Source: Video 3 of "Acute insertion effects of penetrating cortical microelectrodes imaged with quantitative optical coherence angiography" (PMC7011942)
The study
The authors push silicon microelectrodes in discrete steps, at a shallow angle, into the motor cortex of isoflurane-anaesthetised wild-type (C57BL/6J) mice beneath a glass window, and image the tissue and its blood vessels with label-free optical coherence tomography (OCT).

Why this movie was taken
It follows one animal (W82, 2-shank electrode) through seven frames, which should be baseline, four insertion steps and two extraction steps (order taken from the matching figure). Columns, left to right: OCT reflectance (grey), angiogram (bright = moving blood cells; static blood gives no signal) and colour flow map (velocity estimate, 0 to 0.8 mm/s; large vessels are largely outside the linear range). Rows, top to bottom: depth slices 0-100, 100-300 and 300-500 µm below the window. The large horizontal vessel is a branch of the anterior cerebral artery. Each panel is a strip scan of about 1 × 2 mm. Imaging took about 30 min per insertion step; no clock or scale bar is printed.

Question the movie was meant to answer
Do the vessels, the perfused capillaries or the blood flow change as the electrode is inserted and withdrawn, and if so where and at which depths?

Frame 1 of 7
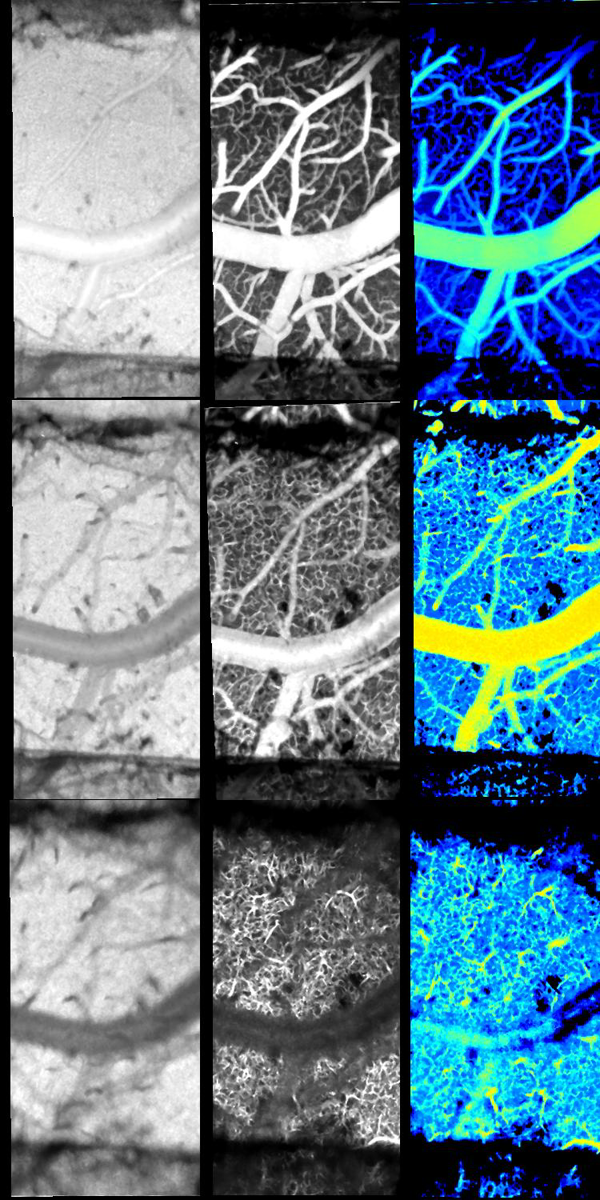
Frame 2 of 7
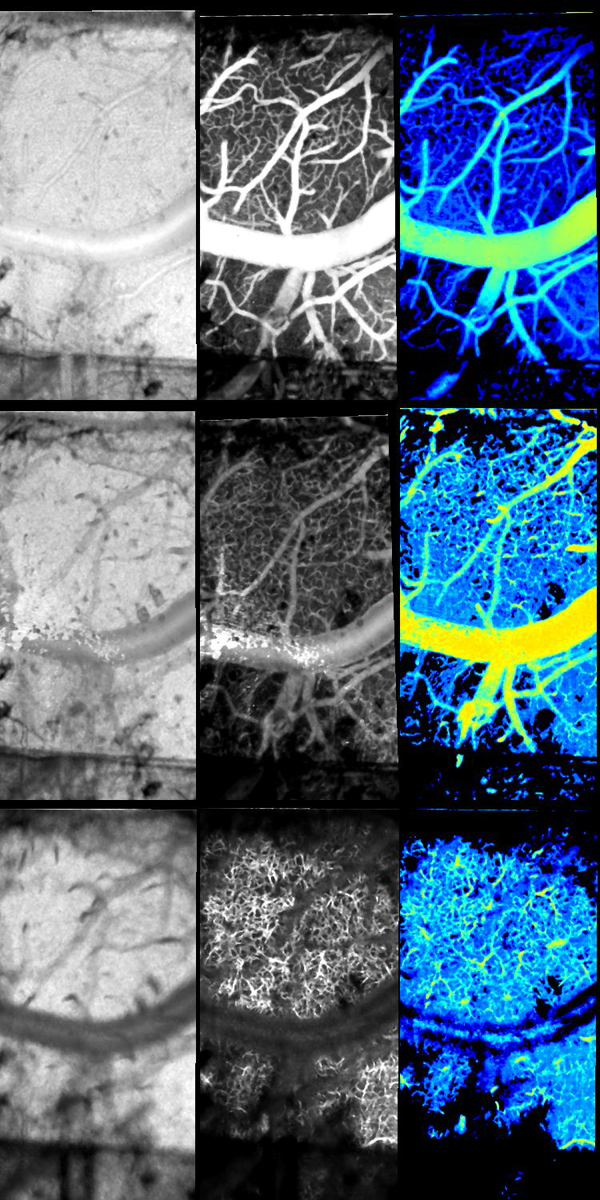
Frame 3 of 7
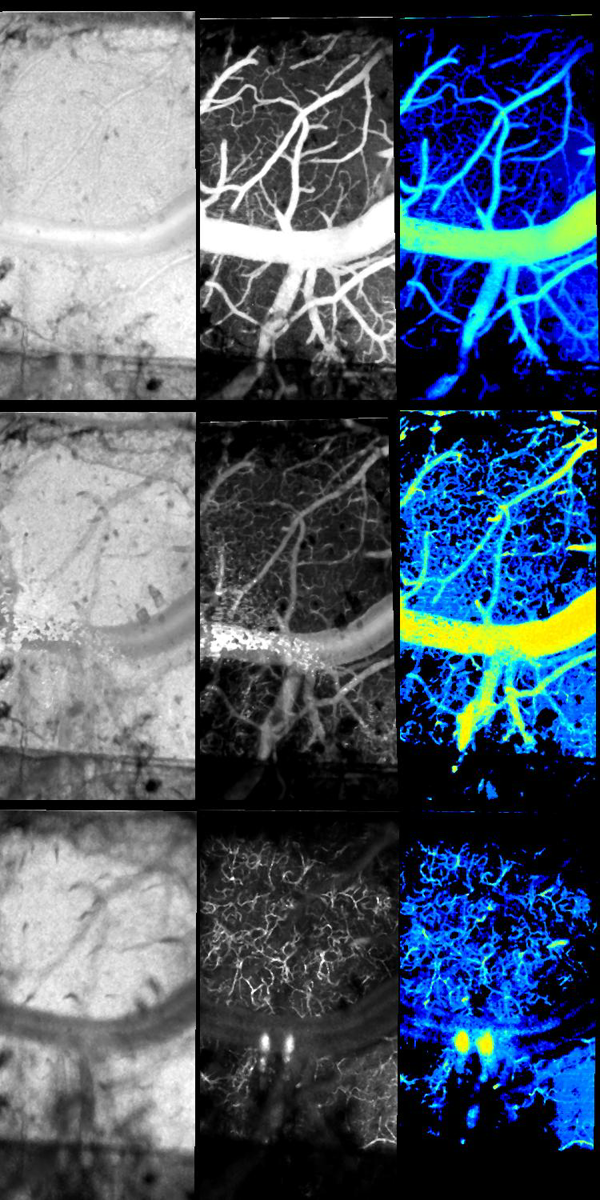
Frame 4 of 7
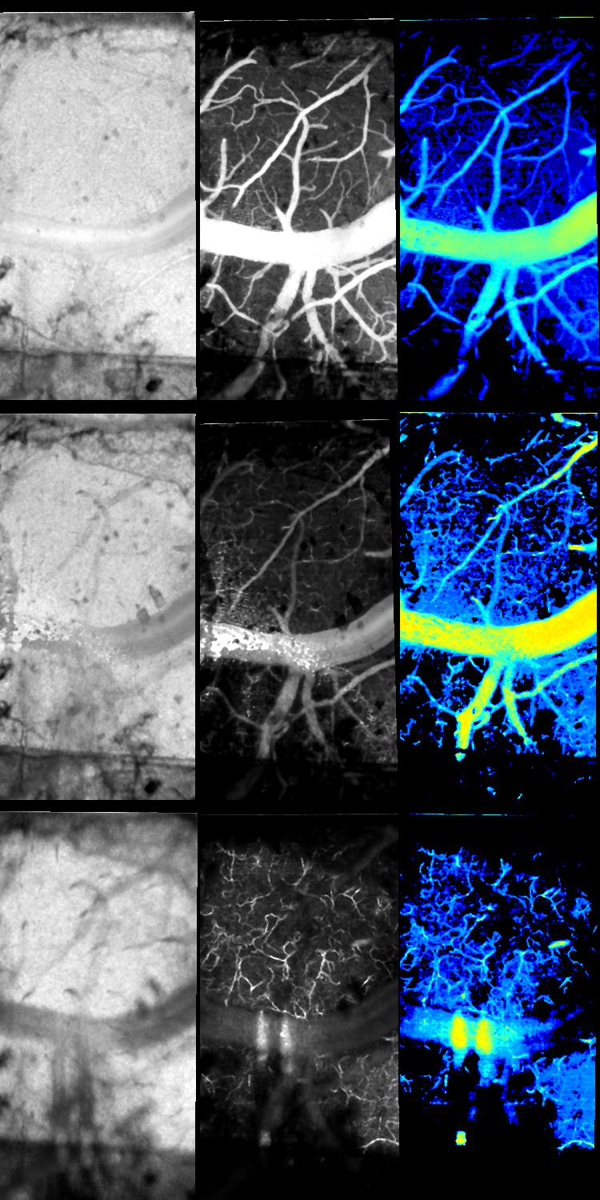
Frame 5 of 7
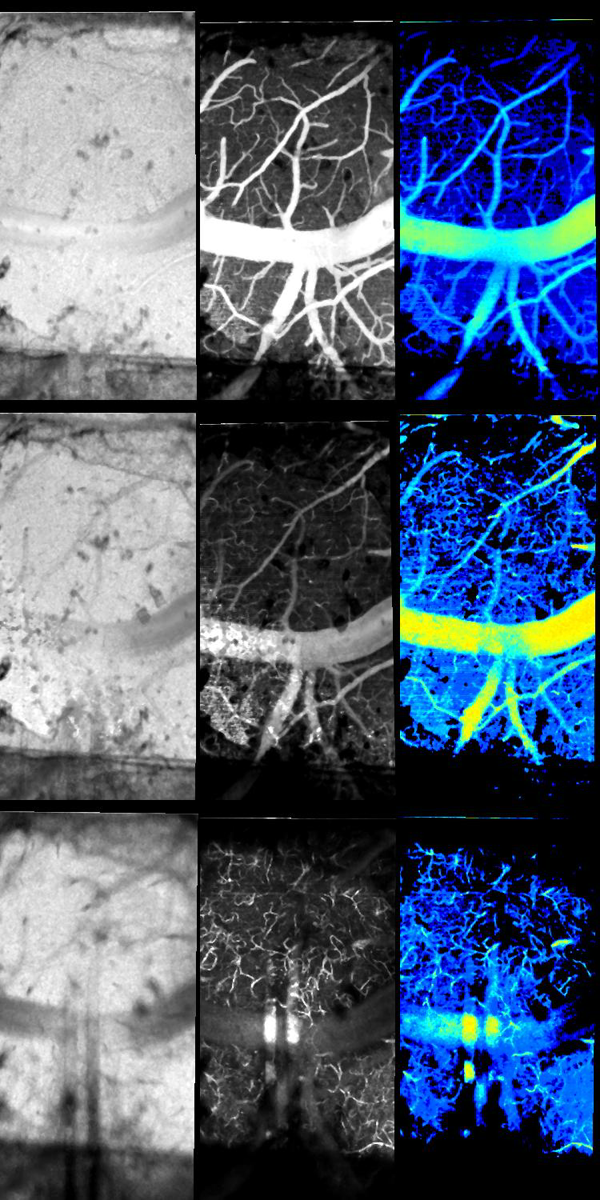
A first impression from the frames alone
One surface branch constricts selectively and partly reopens while its neighbour hardly changes. Seen: the branch narrows by about 15% in frame 2, a quarter in frame 3 and half in frames 4-5, then widens to about 60% and 75% of baseline. The adjacent limb and the main artery keep nearly the same width, and the branch does not dim. Known: cortical arterioles can change tone locally, and anaesthetic or pressure drift usually acts more broadly. Inference: local arteriolar constriction set off by insertion; pressure from displaced tissue is an alternative. The vessel type is unproven.

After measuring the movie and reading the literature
Some surface vessels shrink during electrode insertion
In one mouse, 7 of 12 measured surface vessel segments shrank to about 55-70% of their starting width as an electrode was pushed in and partly recovered after it was withdrawn, while three others, including the two seen to join the large central vessel, kept about 80% or more; whether arteries were tightening is likely but untested.

What cannot be tested comes first: the movie gives no vessel type, no flow direction, no blood pressure and no electrical record, and 0 of 5 other movies opened repeat the event. This is one event in one animal.

The observation itself holds. In the top depth slice the trunk falls to 0.87, 0.75, 0.54 and 0.56 of its starting width through four insertion steps, then returns to 0.63 and 0.76 after withdrawal. Its left limb follows, while a neighbouring limb of similar calibre falls only to 0.81 and ends at 0.98. The deeper slice gives almost the same values.

It is not a single branch. Of 12 segments measured, 7 narrow below 0.70, 2 are intermediate and 3 stay at 0.81 or above; some of the 7 belong to one connected tree. Both usable segments that open into the large central vessel are among the spared. That vessel does not narrow in the top slice; its width in the second slice is lower in places, but bright speckle blurs its edge there.

Imaging artefact is unlikely. Artificial dimming of the baseline image does not change measured width, and the difference survives three fixed thresholds. Reflectance shadows were too noisy to add support. One control shows no net change and one dilates under the same measurement.

The authors attribute the accompanying flow loss to compression of the large vessel, measured as 18% in cross-section, but write that constriction cannot be ruled out. Fig. 7(a) shows the narrowing; I found no mention or measurement of it. Figs 9, 11 and 12 do not plot surface diameters.

Selectivity speaks against simple compression, because a limb opening into a squeezed feeder should narrow first, and pressure should flatten veins before arteries. If the narrowing tree is arterial and the large vessel a vein, as its width suggests, active constriction fits best. That identity is inference, and a halo test did not settle it.

I put active constriction during insertion at about 45%. Passive narrowing after upstream pressure loss and a systemic change in tone each remain above 20%. Anaesthetic dose and temperature were held constant, but I found no pressure or blood-gas values.

The nearest opened paper outside the source, PMC8395146, shows pial arterioles constricting with perfusion loss after subarachnoid haemorrhage. What is left as new is the setting, the spared neighbours and the partial reversal. The decisive check is flow direction from the raw data, then repeated stepped insertion with pressure monitoring and a topical dilator.

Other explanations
Systemic change in arterial tone (carbon dioxide, anaesthetic depth, pressure), about 22%. For: whole field affected, veins would be spared, and the other electrode movies do not repeat it. Against: deepens with insertion, reverses after withdrawal; constant isoflurane dose and 37 °C are stated; the paper reports no control with a decrease. No pressure or gas values were found in the passages read.

Passive narrowing of arteries after loss of upstream pressure, from the paper's ACA compression or a feeder outside the field, about 23%. For: density and flow fall together (Fig. 7) and the paper measured an 18% smaller large vessel in cross-section at step 2, which en-face width cannot exclude. Against: narrowing is already 13-29% in the 7 segments in frame 2, before the electrode passes under the large vessel; the limb joining that vessel is spared.

Local pressure from displaced tissue, about 7%. Against: segments well ahead of the electrode narrow, next to a spared one of equal calibre. Depth-wise displacement was not measured by the paper or here.

Imaging artefact, about 3%. Against: two slices, three thresholds, and a dimming test. Display scaling may change exact percentages.

Spreading depolarisation is a possible trigger of the best reading; it is untested and the published after-constriction is far smaller.

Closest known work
PMC7011942 (source, opened): same images; reports the flow loss and large-vessel compression and leaves constriction open. Left as new: branch diameters, the split between narrowing and spared vessels, and partial reversal.

PMC8395146 (opened, passages; nearest other paper): after subarachnoid haemorrhage in mice, pial arterioles constrict, about 15% of vessels uniformly over long segments, and cortical perfusion falls. Same: long uniform narrowing of surface vessels with perfusion loss. Differs: blood is the trigger; vessel type was known; no stepped insertion and withdrawal. Left as new: the setting and reversibility in one animal.

PMC6856663 (opened, passages): spreading depolarisation in rats, arterioles dilate then constrict to 93-95%; much smaller.

PMC7481125 (abstract only): OCT angiography of pial artery diameter during sensory stimulation; dilation.

PMC11291892 (opened, passages): mouse pial artery and vein perivascular spaces; gave no usable criterion.

Nine searches found no report of this during electrode insertion; only openly licensed titles and abstracts were searched.

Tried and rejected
'One branch only': rejected, 7 of 12 segments narrow strongly. Dimming as the cause: rejected by synthetic dimming. Vessel moving between slices: rejected, same ratios in both slices. Reflectance shadows as independent diameters: too noisy and partly contradictory. Capillary-free halo to tell artery from vein: inconclusive. Large-vessel thickness at x=150 in frame 1 (50 px): measuring error where vessels merge. Thick lower vessel near the shanks: saturated and disturbed, not used. Claim that vessel-selective dilation in SD002, SD005 and SD006 supports vessel type: dropped, since it was judged by eye and not counted. Raw-volume projections and flow direction: not available.

